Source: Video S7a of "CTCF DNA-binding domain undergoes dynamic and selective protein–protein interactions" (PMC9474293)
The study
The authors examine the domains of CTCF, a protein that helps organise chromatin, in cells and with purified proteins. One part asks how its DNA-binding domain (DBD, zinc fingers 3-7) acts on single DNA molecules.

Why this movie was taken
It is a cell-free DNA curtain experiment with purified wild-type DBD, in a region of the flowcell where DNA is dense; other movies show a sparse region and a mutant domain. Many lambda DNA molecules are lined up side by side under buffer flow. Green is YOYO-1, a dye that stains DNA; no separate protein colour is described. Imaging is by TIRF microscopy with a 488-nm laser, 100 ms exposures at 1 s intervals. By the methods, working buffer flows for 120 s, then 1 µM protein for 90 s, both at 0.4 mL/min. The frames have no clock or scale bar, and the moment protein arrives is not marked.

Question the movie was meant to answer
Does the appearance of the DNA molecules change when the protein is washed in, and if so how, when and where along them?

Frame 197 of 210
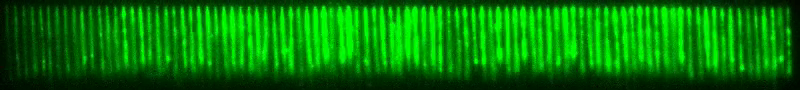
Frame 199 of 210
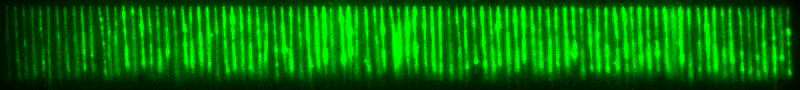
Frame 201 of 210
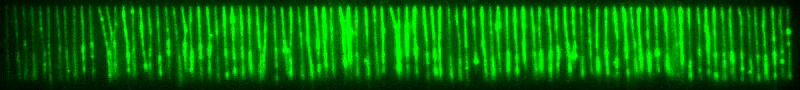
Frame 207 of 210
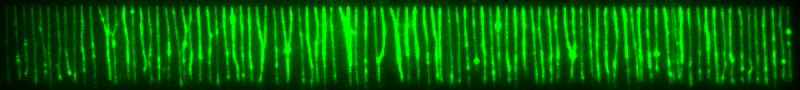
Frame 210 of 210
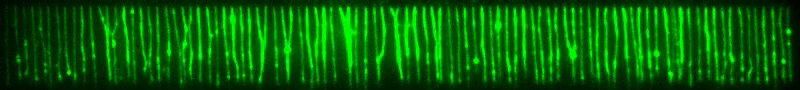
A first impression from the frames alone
Separately tethered DNA molecules zip into Y junctions, most of which then stall. Lanes that stayed parallel for nearly 200 frames lean together from fixed tethers and merge into single strands. The Ys seen at 201-204 are still there at 210, most with little further movement of the fork. Uniform flow cannot tilt selected neighbours toward each other, so bridging by DBD is the likely cause. DBD is only zinc fingers 3-7, so bridging would need either more than one DNA contact per protein or self-association. If the stall is a force balance, the fork angle reports adhesion energy against DNA tension; if it is surface sticking, it does not. Which applies is not known.

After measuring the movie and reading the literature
Neighbouring DNAs join, then the curtain nearly freezes
After the CTCF DNA-binding domain is washed in, roughly 7-10 of about 94 neighbouring DNA pairs in this movie are drawn together into forks, and most forks stop as the lower part of the whole curtain goes still, which fits sticking to the surface better than a balance of adhesion and tension, although no test that could separate the two directly was possible.

The decisive tests, reversing flow after protein arrives and using a passivated surface, are not in the data. Surface sticking and the molecular basis of joining are therefore inferences.

What is seen: lambda molecules flutter in parallel for about 185 frames. Bright nodes appear near frame 187 at two of three fork sites tested, and at frames 199-204 some neighbours lean together from fixed tethers. Between sharp frames 197-198 and 207-210, lane peaks at row 60 fall from 92 to 85 while row 16 keeps 94-95, a loss of roughly 7-10 of about 94 gaps. Blur makes the count unreliable before that, and row 72 rises as blur clears. One joined pair appears in the sparse wild-type movie and none evident with R377C, though arrival of the mutant protein is not marked.

The forks are varied. In the left group two strands merge but a third, tied to them, runs on separately; another pair touches and parts. Of six forks tracked, five move toward the tether by frame 204; afterwards four move two rows or less and two creep four and eight rows. A seventh forms late. Stem brightness does not prove that two full strands are paired.

Why do most stop? Lanes across the curtain lose lateral motion at the same time, from 0.26-0.39 to 0.033 px per frame, while R377C stays at 0.26-0.34. Compression is unlikely: lower-half noise at equal brightness falls threefold, dark background barely changes. The far edge moves outward, row 75 to 81, so there is no net shortening of this dense curtain. In pair 374/382 the lower right arm swings about 4 px at frames 206-208 while its upper half stays within about 0.5 px, bowed outward. This suggests that the upper arm is held, but it is one event, and contact with an unseen strand is not excluded. Against full pinning are two creeping forks, the late fork, unchanged noise near the tethers, and an equivocal freeze in the sparse movie. Stiffening by bound protein may contribute.

Conclusion: DBD-linked joining is likely; pinning is the better explanation for most stalled forks; final fork angles should not be read as adhesion energy without the missing tests.

Fig. 4G of the paper prints these forks at 20 s, while the curtain text found discusses binding, shrinking and end clusters. Bridging by other proteins is established and CTCF clusters bridging several DNAs has been proposed. What remains new is the description and timing of zipping and stilling for this domain: a new case of a known kind, of modest interest.

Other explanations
Force balance of adhesion and tension. For: 5 of 6 forks advance then 4 of 6 stop; the two creeping forks fit a moving balance. Against: lanes without forks still at the same time; upper arm does not respond when its lower part swings (n=1). About 0.2 for most forks.
Strands caught separately by the surface while touching, no attraction. For: general stilling. Against: upstream fork advance and bright nodes before the fork in 2 of 3. About 0.1; cannot be excluded for close pairs 431/440 and 632/640.
Overlap in projection. For: stem intensity does not show two strands (4 of 4 below the single-lane median). Against: active convergence from 8 px to unresolved and the late capture. About 0.08.
Protein coating stiffens DNA. Explains less flutter and greater extension; does not by itself explain stable bows. A likely contributor, not separable here.
Flow stop. Against: DNA collapsed to the barrier at frame 43 but stays extended at the end. About 0.03 as sole cause.
Codec freeze or repeated frames. Against: background noise persists, R377C unaffected, no duplicates. Under 0.02.

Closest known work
Nearest opened: PMC9474293 (source), whose Fig. 4G prints the forks without comment in the passages read. What is left as new is only their description, timing, count and the near-freeze.
PMC11194110 (opened, passages): CTCF zinc fingers mediate clustering on DNA; bridging of multiple DNAs by CTCF clusters is proposed as one explanation of impaired transcription. Same region and idea; no zipping of tethered DNAs in passages read.
PMC7373190 (opened, passages): Cren7/Sis7d bridge DNA and compact singly tethered flow-stretched lambda DNA. Same type of assay; no forks between neighbours in passages read.
PMC7932698 (opened, passages): HP1alpha compacts DNA in curtains; no neighbour joining in passages read.
PMC9242446 (opened, passages): ParB recruitment in trans between crossing DNAs; no zipping.
PMC13308056 (opened, reference list only): microtubule bundling by condensates; analogue.
PMC10195810 (opened, passages): curtain protocol; no match.
PMC6881171 (abstract in search only): cohesin bridges separate DNAs in optical tweezers.
Ten searches found no report of CTCF DBD zipping curtain neighbours; the VRN1 and original HP1alpha curtain papers cited by the source were not opened.

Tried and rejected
Path-following merge counter: 13-18 apparent merges in blurred pre-protein frames against 12 at the end, so rejected. Two-Gaussian pair fits: unreliable in merged or three-lane regions, output cut off. Stem/arm intensity: control range too wide, values all below the control median. Fork detector before about frame 200, and for 141/149, 431/440, 632/640: not reliable. Mean frame difference in mmc16: did not confirm the freeze there. Fork angle was not converted to energy because the arms may not be free.

